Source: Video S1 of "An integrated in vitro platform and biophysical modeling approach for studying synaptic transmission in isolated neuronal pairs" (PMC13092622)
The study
The authors culture human iPSC-derived NGN2 excitatory neurons in thin PDMS microstructures, with wells (openings 10 µm wide) connected to microchannels 10 µm wide. They use these, with microelectrode arrays and a biophysical model, to study synaptic transmission between pairs of neurons.

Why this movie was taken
It is part of the basic description of the culture method. The channels were filled with Matrigel, and dissociated neurons were seeded over the top of the microstructure, so they land at random. Filming covers DIV 0 to DIV 1 (days in vitro), right after seeding. Neurons express GFP (green), which marks the cells; no activity sensor or drug is mentioned. Top panel: green fluorescence alone. Bottom panel: the same field as a greyscale transmitted-light image of the microstructure with the green overlaid. The printed clock runs from 0 h 00 min to 14 h 02 min. Scale bar 500 µm. Which channel design is shown is not stated.

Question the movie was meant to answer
Where are the neurons relative to the wells and microchannels during the first hours after seeding, and do their position, number or shape change?

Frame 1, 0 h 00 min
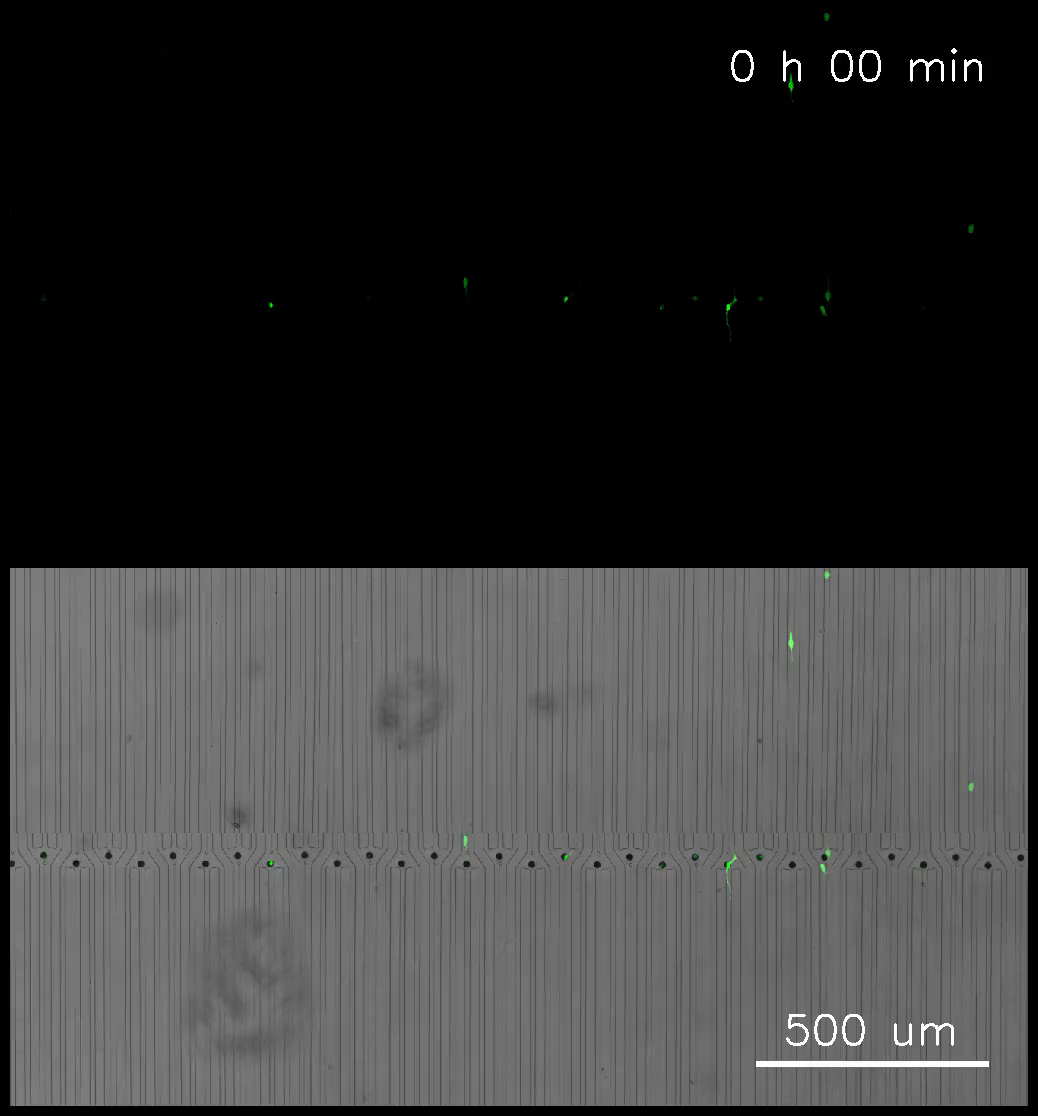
These human NGN2 neurons are rebuilding their shape after dissociation, and most of them are doing so next to the wells that let them into the microstructure. NGN2 drives iPSCs to an excitatory fate. After replating, such neurons generally attach through integrins to laminin-rich matrix such as Matrigel, then push out actin-driven growth cones backed by microtubules. A 10 µm opening is about as wide as a soma, so few cells should enter each well, and the channels should steer their neurites along one axis toward possible partners. GFP shows where cells are and what shape they have, not whether they fire or form synapses. The movie therefore tests where randomly landed neurons settle and whether they stay there.

At clock zero about a dozen labelled neurons are visible. Most lie in or beside the staggered wells, while many wells hold no visible GFP cell. Several are compact and rounded, but one at a well already has a thin process roughly 70 µm long running into a channel, so clock zero probably falls some time after seeding. Three others lie well away from the wells, one about 150 µm out and two some 450 and 600 µm out; the middle one is spindle-shaped and aligned with the channels. They may have migrated there, been carried in by flow, or be lying on top of the PDMS; one frame cannot say which.

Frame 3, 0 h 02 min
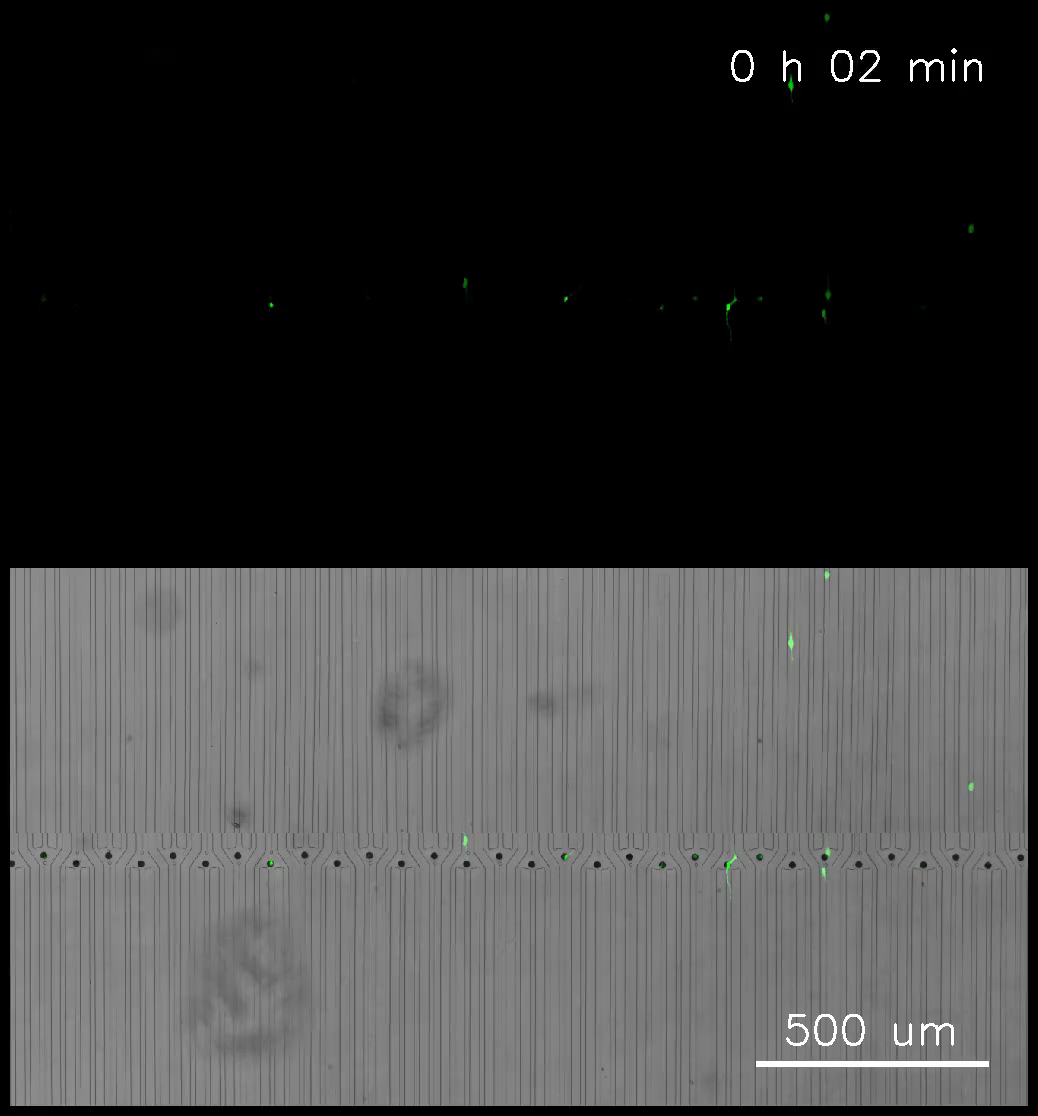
Most of these neurons hold their position over these two minutes, as expected if they are already anchored to the matrix or confined by the PDMS. The long process at one well has not measurably lengthened. Growth cones typically advance a fraction of a micrometre to about a micrometre per minute, so two minutes of growth would be hard to resolve at this scale. The three neurons far from the wells also stay put, which argues against ongoing drift in flow but does not show how they got there.

The clearest change is in the closely spaced pair at one well. The lower cell goes from slanted to more elongated along the channel, and its bright body lies roughly 10 µm farther from the well, while its partner barely moves. That would be fast for steady neuronal migration. It could be a brief nucleokinesis-like advance, with actomyosin pulling the soma forward, or the cell relaxing into the channel. A single step cannot tell these apart or establish sustained migration.

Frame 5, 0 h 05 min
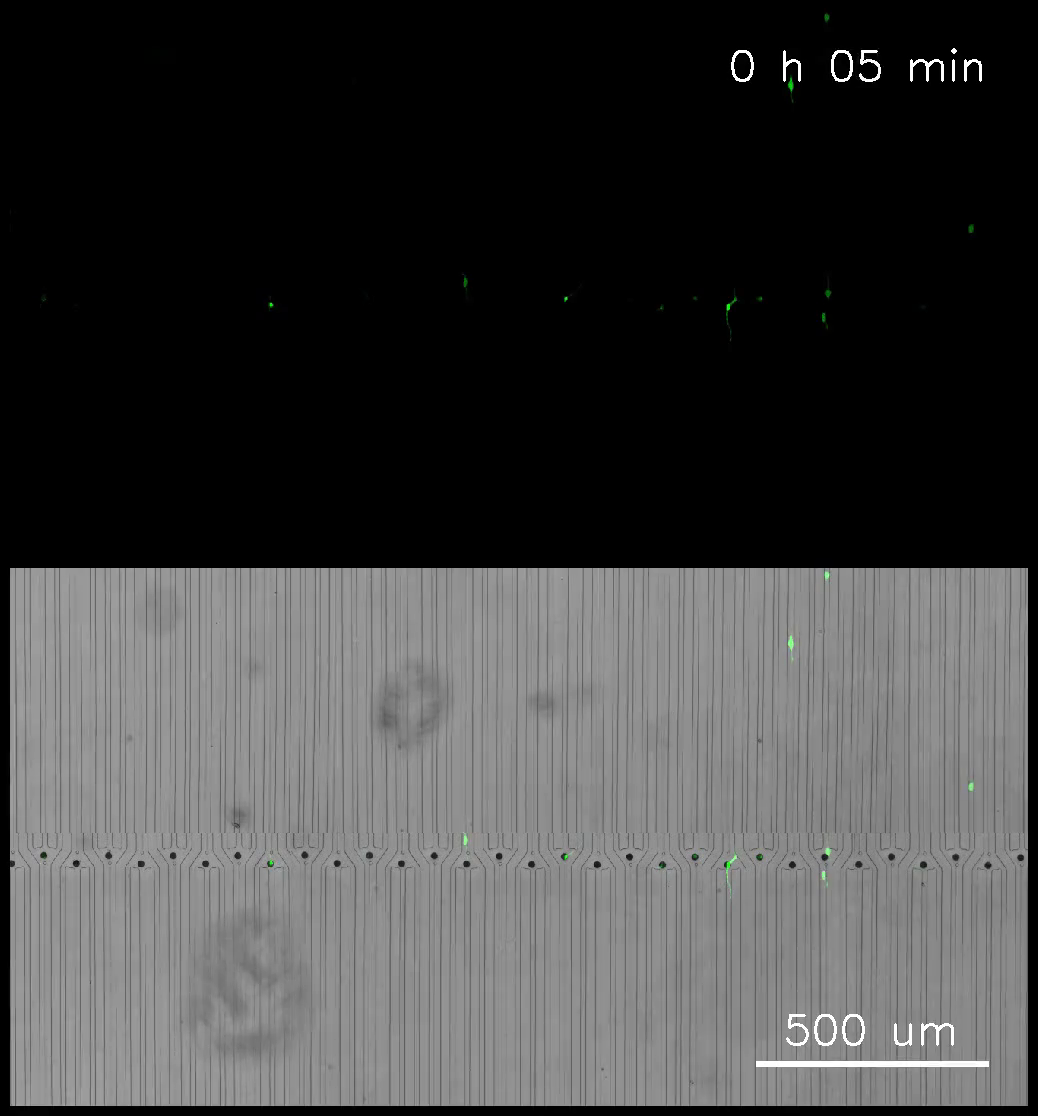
The lower neuron of the closely spaced pair is travelling along its channel away from the well. Its GFP-filled body lies roughly 7–10 µm farther out than three minutes ago, in the same direction as the previous step, and a thin process still points ahead of it. A second step weakens the earlier idea of a one-off relaxation into the channel and favours active migration. In other migrating neurons, a leading process grips the matrix, then microtubule motors and actomyosin bring the nucleus and soma forward. About 2–3 µm per minute is quick for a neuron, so this is probably a burst. Local flow or elastic recoil of the matrix remains possible, although the partner cell beside the well hardly moves.

The other neurons, including those far from the wells, keep their positions, and the long process shows no clear growth. Motility so early therefore differs between cells, and landing near a well does not fix a soma there.

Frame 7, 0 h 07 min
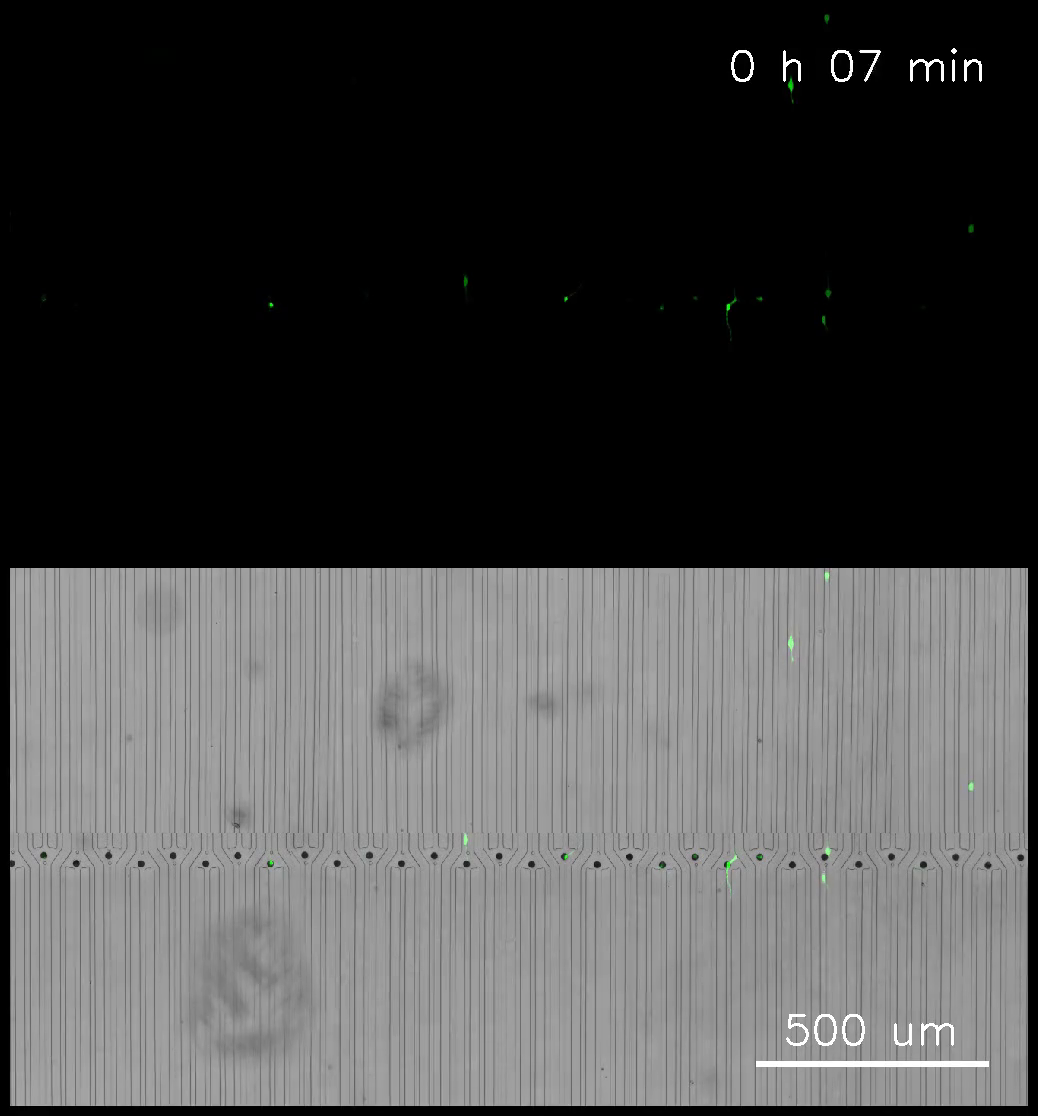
The lower neuron of the pair keeps moving out along its channel. Its GFP-filled soma lies roughly another 5–7 µm from the well, a third step in the same direction, for a total of a little over 20 µm in seven minutes. This persistence makes elastic recoil of the matrix less likely. The soma seems to gain slightly on the tip of the thin process ahead of it, so the visible process looks shorter. That would fit a soma being drawn into an anchored leading process, probably by actomyosin and dynein acting on the nucleus, but the difference is near the resolution limit. The 10 µm walls probably keep the movement straight. Nothing here shows which force moves the cell.

Its partner stays beside the well, and the long process and the neurons far from the wells show no measurable change. General flow along the structure is therefore unlikely, although local flow within one channel is not excluded.

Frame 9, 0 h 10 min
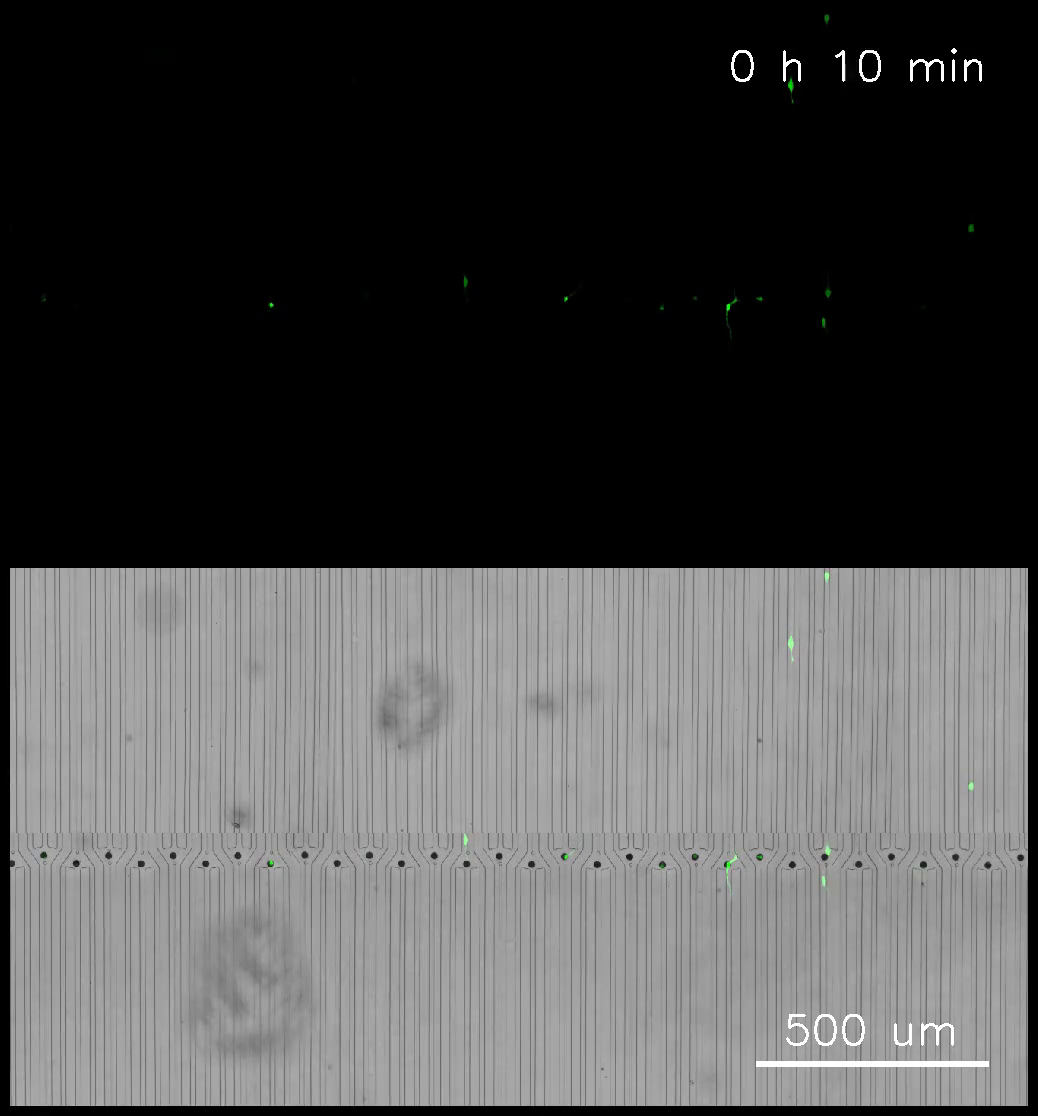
The migrating neuron of the pair makes a fourth step outward along its channel, its GFP-filled soma about 7 µm farther from the well, for a total of roughly 30 µm in ten minutes. The thin process ahead of it has almost disappeared, while the cell's visible front stays about where it was. This strengthens the earlier hint that the soma is catching up with a tip that is holding still, as expected if the leading process is anchored to the Matrigel and the nucleus and cytoplasm are drawn into it. Passive carriage by flow would more likely shift tip and soma together. The process may also have retracted or become too thin to detect. If movement depends on this process, the cell probably has to extend a new one or pause.

Its partner and the neurons far from the wells stay in place, and the long process shows no convincing growth.

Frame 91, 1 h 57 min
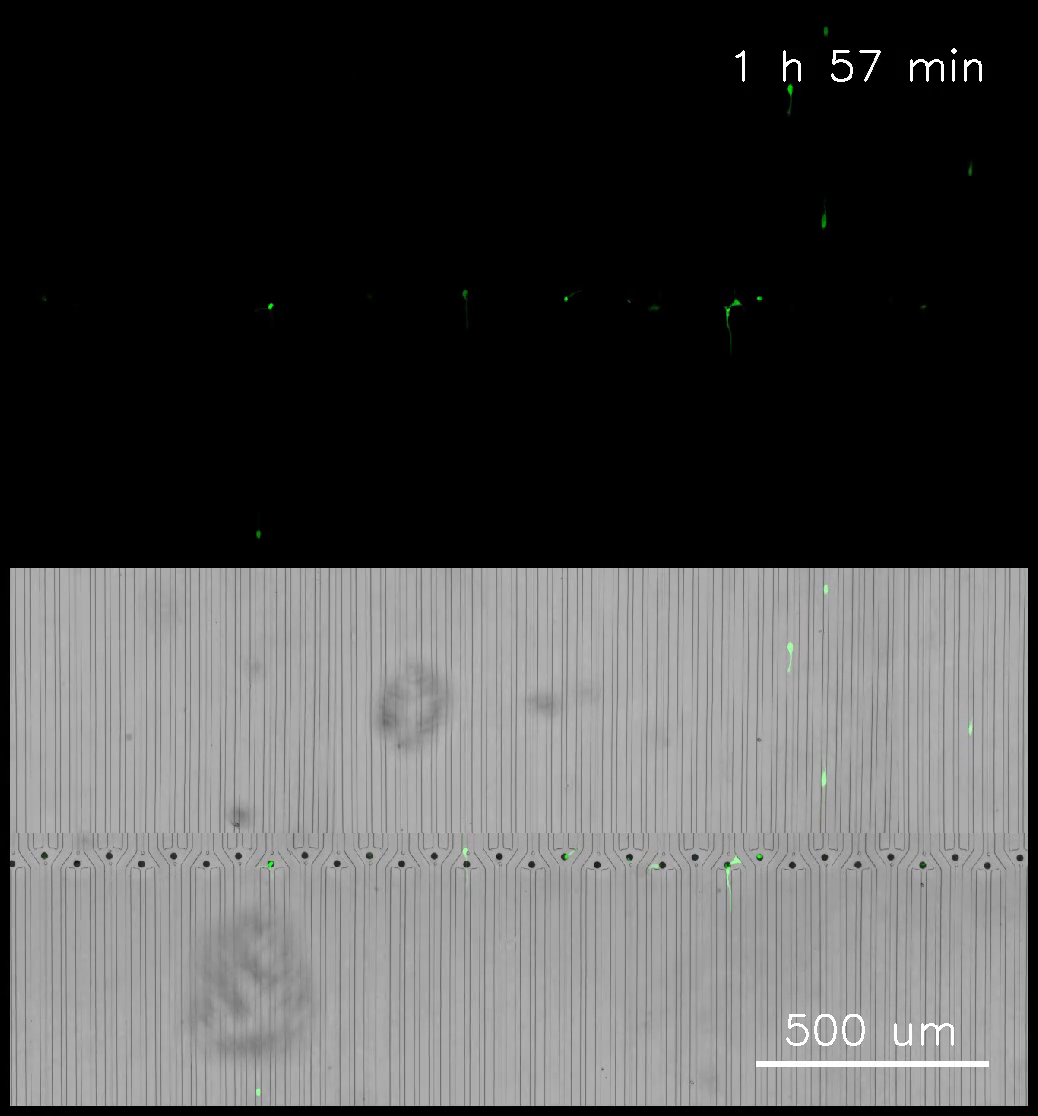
The labelled neurons have turned out to be mobile and able to reverse, so their landing sites do not yet fix who will be partners. The lower cell of the pair kept moving outward until about 0 h 21 min, some 50 µm from where it began. Within minutes it shifted about 10 µm sideways, its process now pointed back toward the wells, and it ran past the well region into the opposite channel behind its partner at 2–3 µm per minute. This switch of the leading process to the opposite side supports repolarization rather than recoil. In migrating neocortical neurons single steps reach about 2 µm per minute but average only some 50 µm per hour [PMC2440755], so this long run is unusually persistent. Its partner did not stay put either. The two now form a single elongated GFP body about 160 µm from the well; they are probably touching or overlapping, since fusion is unlikely.

One distant neuron moves away from the wells and another toward them, which argues against a common flow. A further neuron enters at the far end of a channel.

The long process gains about 25 µm, most of it in the last hour, within growth-cone range. Another neuron beside a well extends a process across to the opposite channel while its soma moves some 25 µm after it.

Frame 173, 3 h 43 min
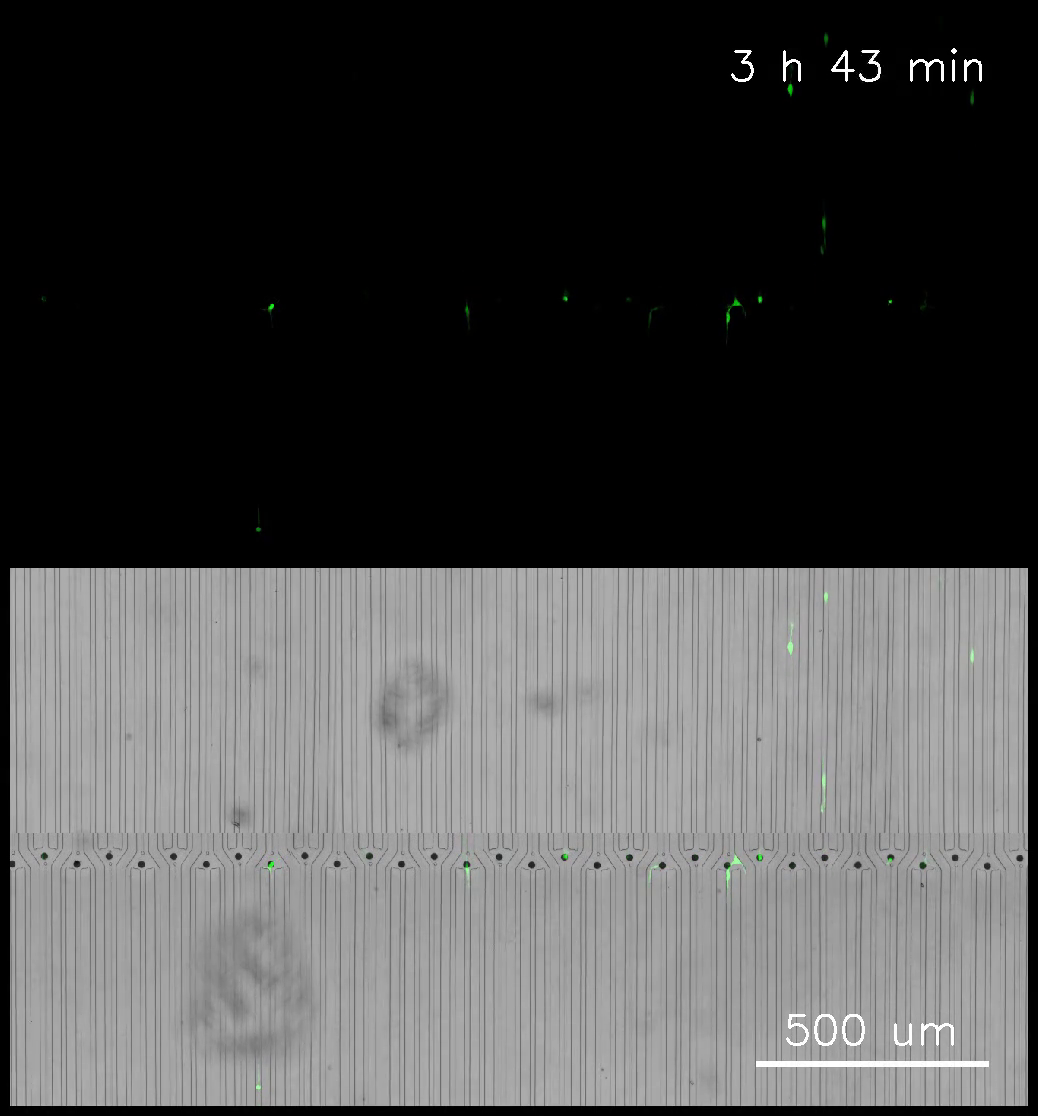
The neurons are still choosing directions, and soma movement and neurite growth are taking turns. The neuron that had sent a process across its well has now moved its soma about 35 µm after it, into the opposite channel, while the tip gained little. This second case of a soma catching up with its process supports nucleokinesis. The outward-moving distant neuron covers about 155 µm, but in bursts near 2 µm per minute separated by half an hour at about 0.7 µm per minute, as expected from cycles of adhesion and soma pulling.

Another distant neuron loses its well-facing process, then shows one on the opposite side without net soma movement: probably repolarization before a reversal. The long process first extends slightly, then withdraws about 30 µm below its earlier reach as GFP-filled cytoplasm accumulates in the channel, so its growth was not yet stable.

The joined pair stretches back toward the wells into two bright parts, either cells separating or a swollen new process. A bright cell also appears in a previously unmarked well, probably arriving from above.

